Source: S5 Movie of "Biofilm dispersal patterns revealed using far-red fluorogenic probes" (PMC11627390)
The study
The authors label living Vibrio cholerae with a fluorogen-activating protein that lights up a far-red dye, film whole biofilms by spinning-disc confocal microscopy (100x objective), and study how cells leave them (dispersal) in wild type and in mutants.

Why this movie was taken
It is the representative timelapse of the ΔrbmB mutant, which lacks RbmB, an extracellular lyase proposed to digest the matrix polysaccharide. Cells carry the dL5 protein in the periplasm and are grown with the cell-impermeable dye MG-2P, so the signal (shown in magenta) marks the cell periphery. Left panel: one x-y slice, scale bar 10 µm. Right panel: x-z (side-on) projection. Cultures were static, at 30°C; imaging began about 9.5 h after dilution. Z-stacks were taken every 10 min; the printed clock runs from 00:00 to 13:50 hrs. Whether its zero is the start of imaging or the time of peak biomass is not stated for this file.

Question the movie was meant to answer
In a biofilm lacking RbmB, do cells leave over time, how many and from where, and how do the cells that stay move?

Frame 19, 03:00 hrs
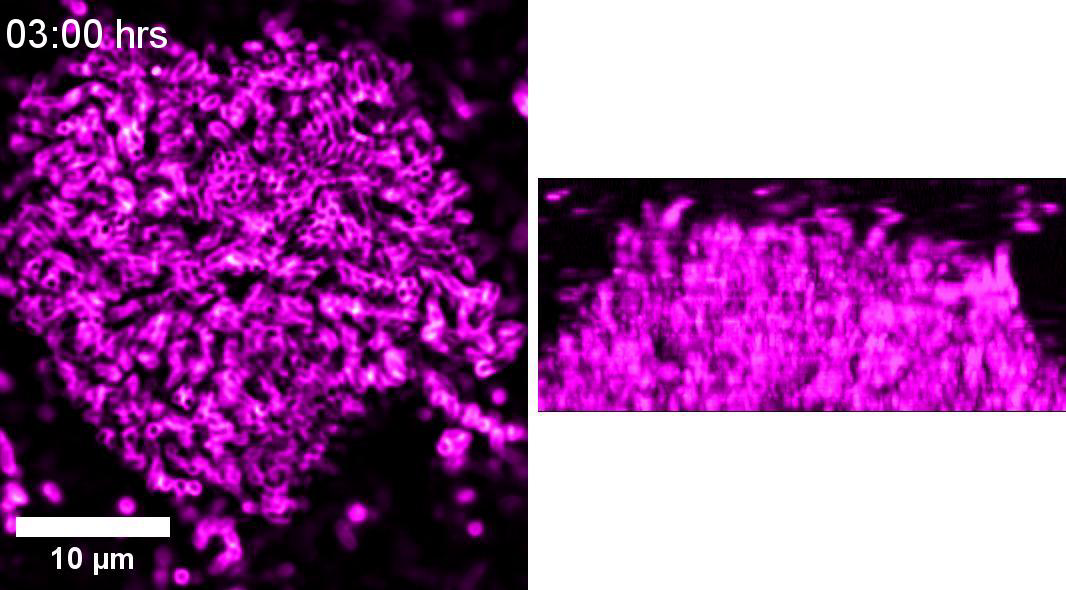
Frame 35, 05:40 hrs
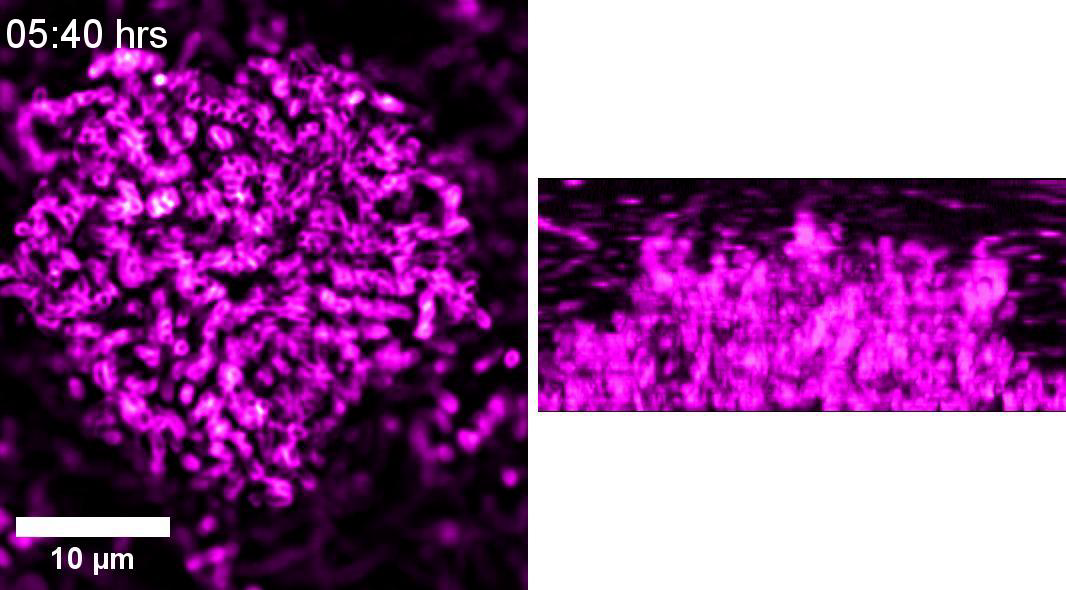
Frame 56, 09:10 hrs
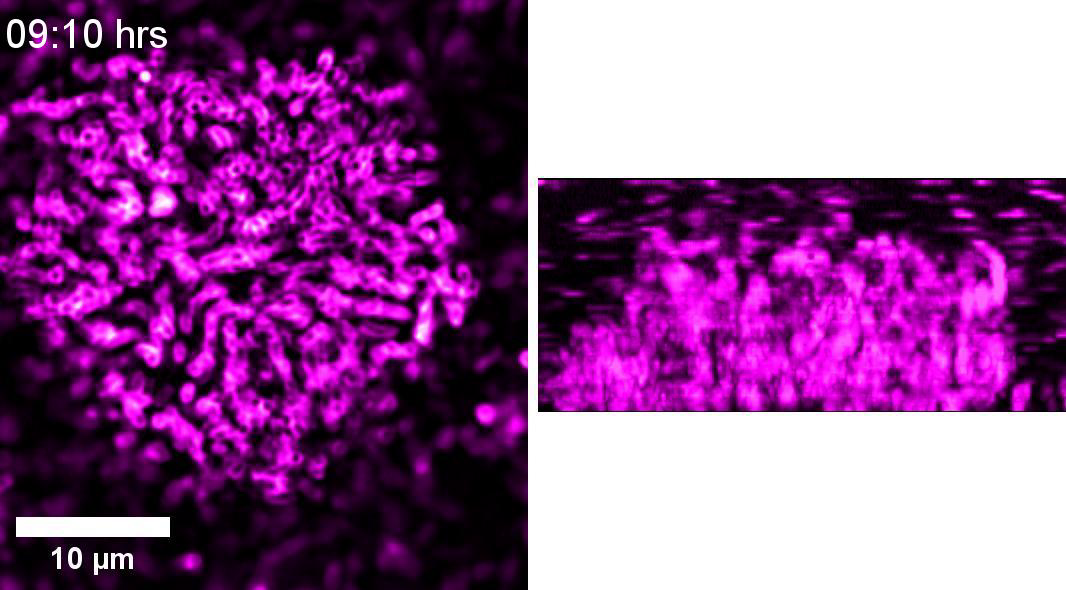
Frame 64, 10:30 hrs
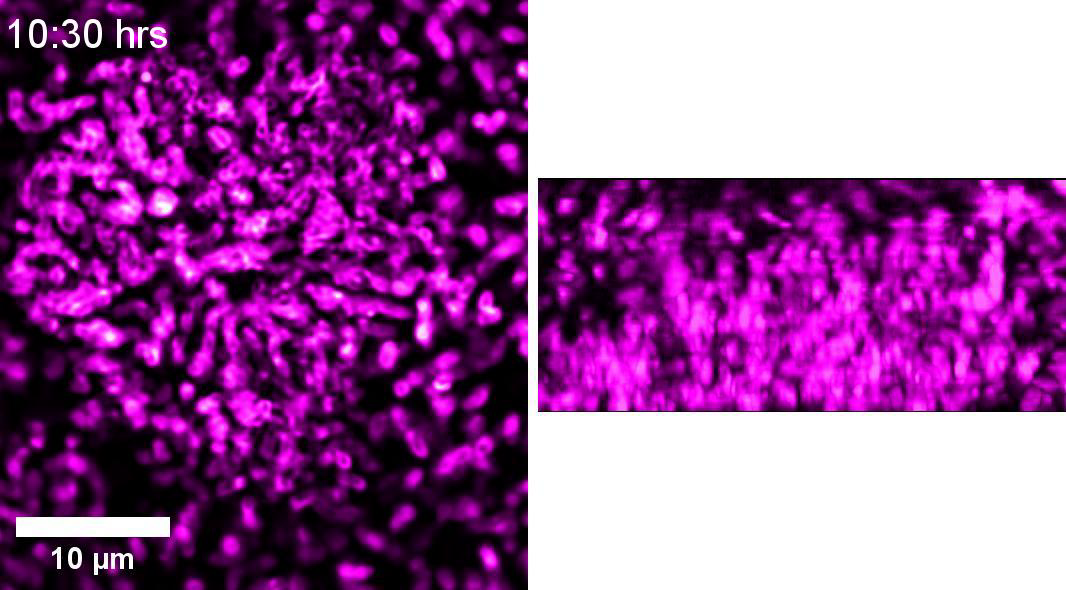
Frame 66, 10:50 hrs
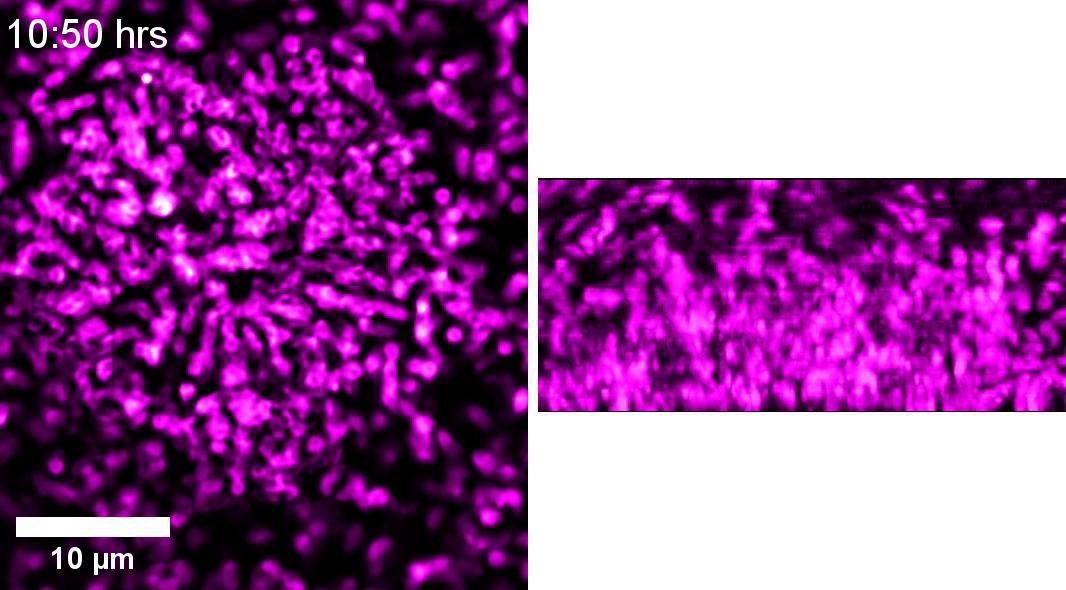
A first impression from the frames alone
Filled, broad cells and hollow, fine cells coexist in separate sectors. Seen: the change from hollow outlines to filled, broader profiles is uneven. By about 03:00–03:50 the sector around the future bright pair has coarse, bright cells and wide dark seams, while an adjacent sector still shows small, closely spaced rings. Traces of this contrast remain past 10:30. Inference: local differences in orientation, starvation state, envelope or periplasm volume, matrix content or lineage. If the difference is physiological, dispersal readiness varies by sector and not only with depth from the edge. Tilt and optical blur could produce part of it.

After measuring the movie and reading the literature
Hollow cell outlines persist in off-centre biofilm patch
In one optical slice of one ageing cholera biofilm lacking the matrix-cutting enzyme RbmB, crisp hollow cell outlines fade everywhere but fade less in one off-centre patch than in its neighbour; the solid-looking objects are no wider there, and the cause is untested.

What could not be tested comes first: cell tilt, focal depth, viability and replication. One slice of one biofilm per strain cannot separate them, so the cause of the pattern stays open.

What is seen: early in this ΔrbmB movie most cells are thin bright outlines around dark interiors. These interiors fade across the mound (0.32 to 0.07 lumens per um2) while seams open. A patch right of the bright pair keeps about 1.5-2 times more lumens than the pair's sector from about 03:00, in 12 of 12, 17 of 17 and 95% of 19 frames in three later windows (frames not independent). The map persists (frame 19 vs 84, r = 0.54) and is not explained by radius from the mound centroid.

What fails: at frame 12 the lumen contrast is reversed, although fine contrast already leans slightly to the ring sector. The filled objects are not broader than those in the ring sector. Some are clumps with several lumens. Frames after 84 are copies.

Comparison: WT and ΔlapG show a hollow core and filled rim, centred within about 4 um, though WT has a non-radial part too. ΔcheY has an off-centre patch, unstable over time. Offset exceeds 5 um in 2 of 4 biofilms tested, both touching the field edge, so this is no strain effect.

My reading, at about 50%, is an off-centre packed remnant among loosened, tilted, clumped cells. Against it, texture change stops tracking occupied fraction later in the movie (0.59 falling to 0.05), does not track signal loss, and the ring patch is the less static sector at frames 26-41. Local focus or tilt alone is the main rival: a blur of about 0.1 um removes about half the lumens, though uniform blur gives no sector difference and narrows seams instead of widening them. Physiology is untested; free cells look filled at unchanged width, but most did so from the start.

Sector-wise readiness to disperse is not supported in ΔrbmB (partial correlations -0.20 to 0.20); in WT 2 of 4 intervals are positive (0.37, 0.29).

The source paper reports a retained core and regional heterogeneity of motion, but plots ΔrbmB only as radial or whole-biofilm averages. RbmB's trimming of surface polysaccharide (PMC11695861) could favour clumps without RbmB; that link is inference. What is left as new is a lead: one off-centre texture patch, worth checking in replicate z-stacks.

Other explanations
1. Local tilt, focal depth, clipping or processing with no real loosening (about 30%). For: small blur removes lumens; Methods use Denoise.ai and top-hat filtering (not stated whether the movie shows processed data); pair sector clips more. Against: uniform blur affects both sectors alike and raises occupied fraction (0.80 to 0.87), while the real one falls; crisp and filled objects share frames for hours.
2. Cell physiology: starvation, envelope or periplasm change, dye entering dead cells (about 15%). For: lumens fall in WT, ΔcheY, ΔlapG and ΔrbmB as cultures age; hollow fraction of free cells falls 0.19 to 0.04 (n = 158 and 737 detections). Against: their width is unchanged (0.89 to 0.90 um), sector widths equal. Free cells were mostly filled from the start, so they are a weak control. Untested.
3. Patches fixed by lineage or matrix from the start (about 5%): late map not predicted by frame 1 (r 0.08) and weakly by frame 12 (0.31); no lineage or matrix marker.
Claimed consequence, dispersal readiness by sector: came out against in ΔrbmB. Partial rho of starting texture with later signal change: -0.20, -0.02, 0.13, 0.20. WT: -0.10, 0.13, 0.37, 0.29, so positive in 2 of 4 intervals; ΔcheY: -0.18, -0.41, -0.27, 0.35; ΔlapG: -0.15 to 0.07. Signal change in one slice is a proxy, not a count of departures.

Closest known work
Nearest, opened: PMC11627390 (source). Same: dense retained core in WT, regional heterogeneity of motion. Differs: measures density and displacement, not profile texture, mainly against radius. Left as new: a texture patch off-centre in one ΔrbmB biofilm, with a less stable one in ΔcheY.
PMC11695861 (opened in passages): RbmB trims surface VPS and turns cell-matrix attraction to repulsion, helping cells leave as aggregated groups; could explain persisting clumps in ΔrbmB, but does not describe these sectors in the passages read.
PMC8599862 and PMC7768729 (search abstracts only, not opened): orientation domains in growing biofilms; matrix-digestion enzymes in dispersal.

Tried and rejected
Frames 85-336 as data: copies. Broader cells in the pair sector: equal widths. Pre-existing lumen contrast: reversed at frame 12. Radius from mound centroid: 4-15% from frame 19. Uniform blur as sole cause: wrong effect on seams, no sector difference. Drift: negligible. Texture as predictor of signal loss in ΔrbmB: weak, sign-changing. A more static ring patch: reverses mid-movie. A check failed on syntax and was rerun as a check.

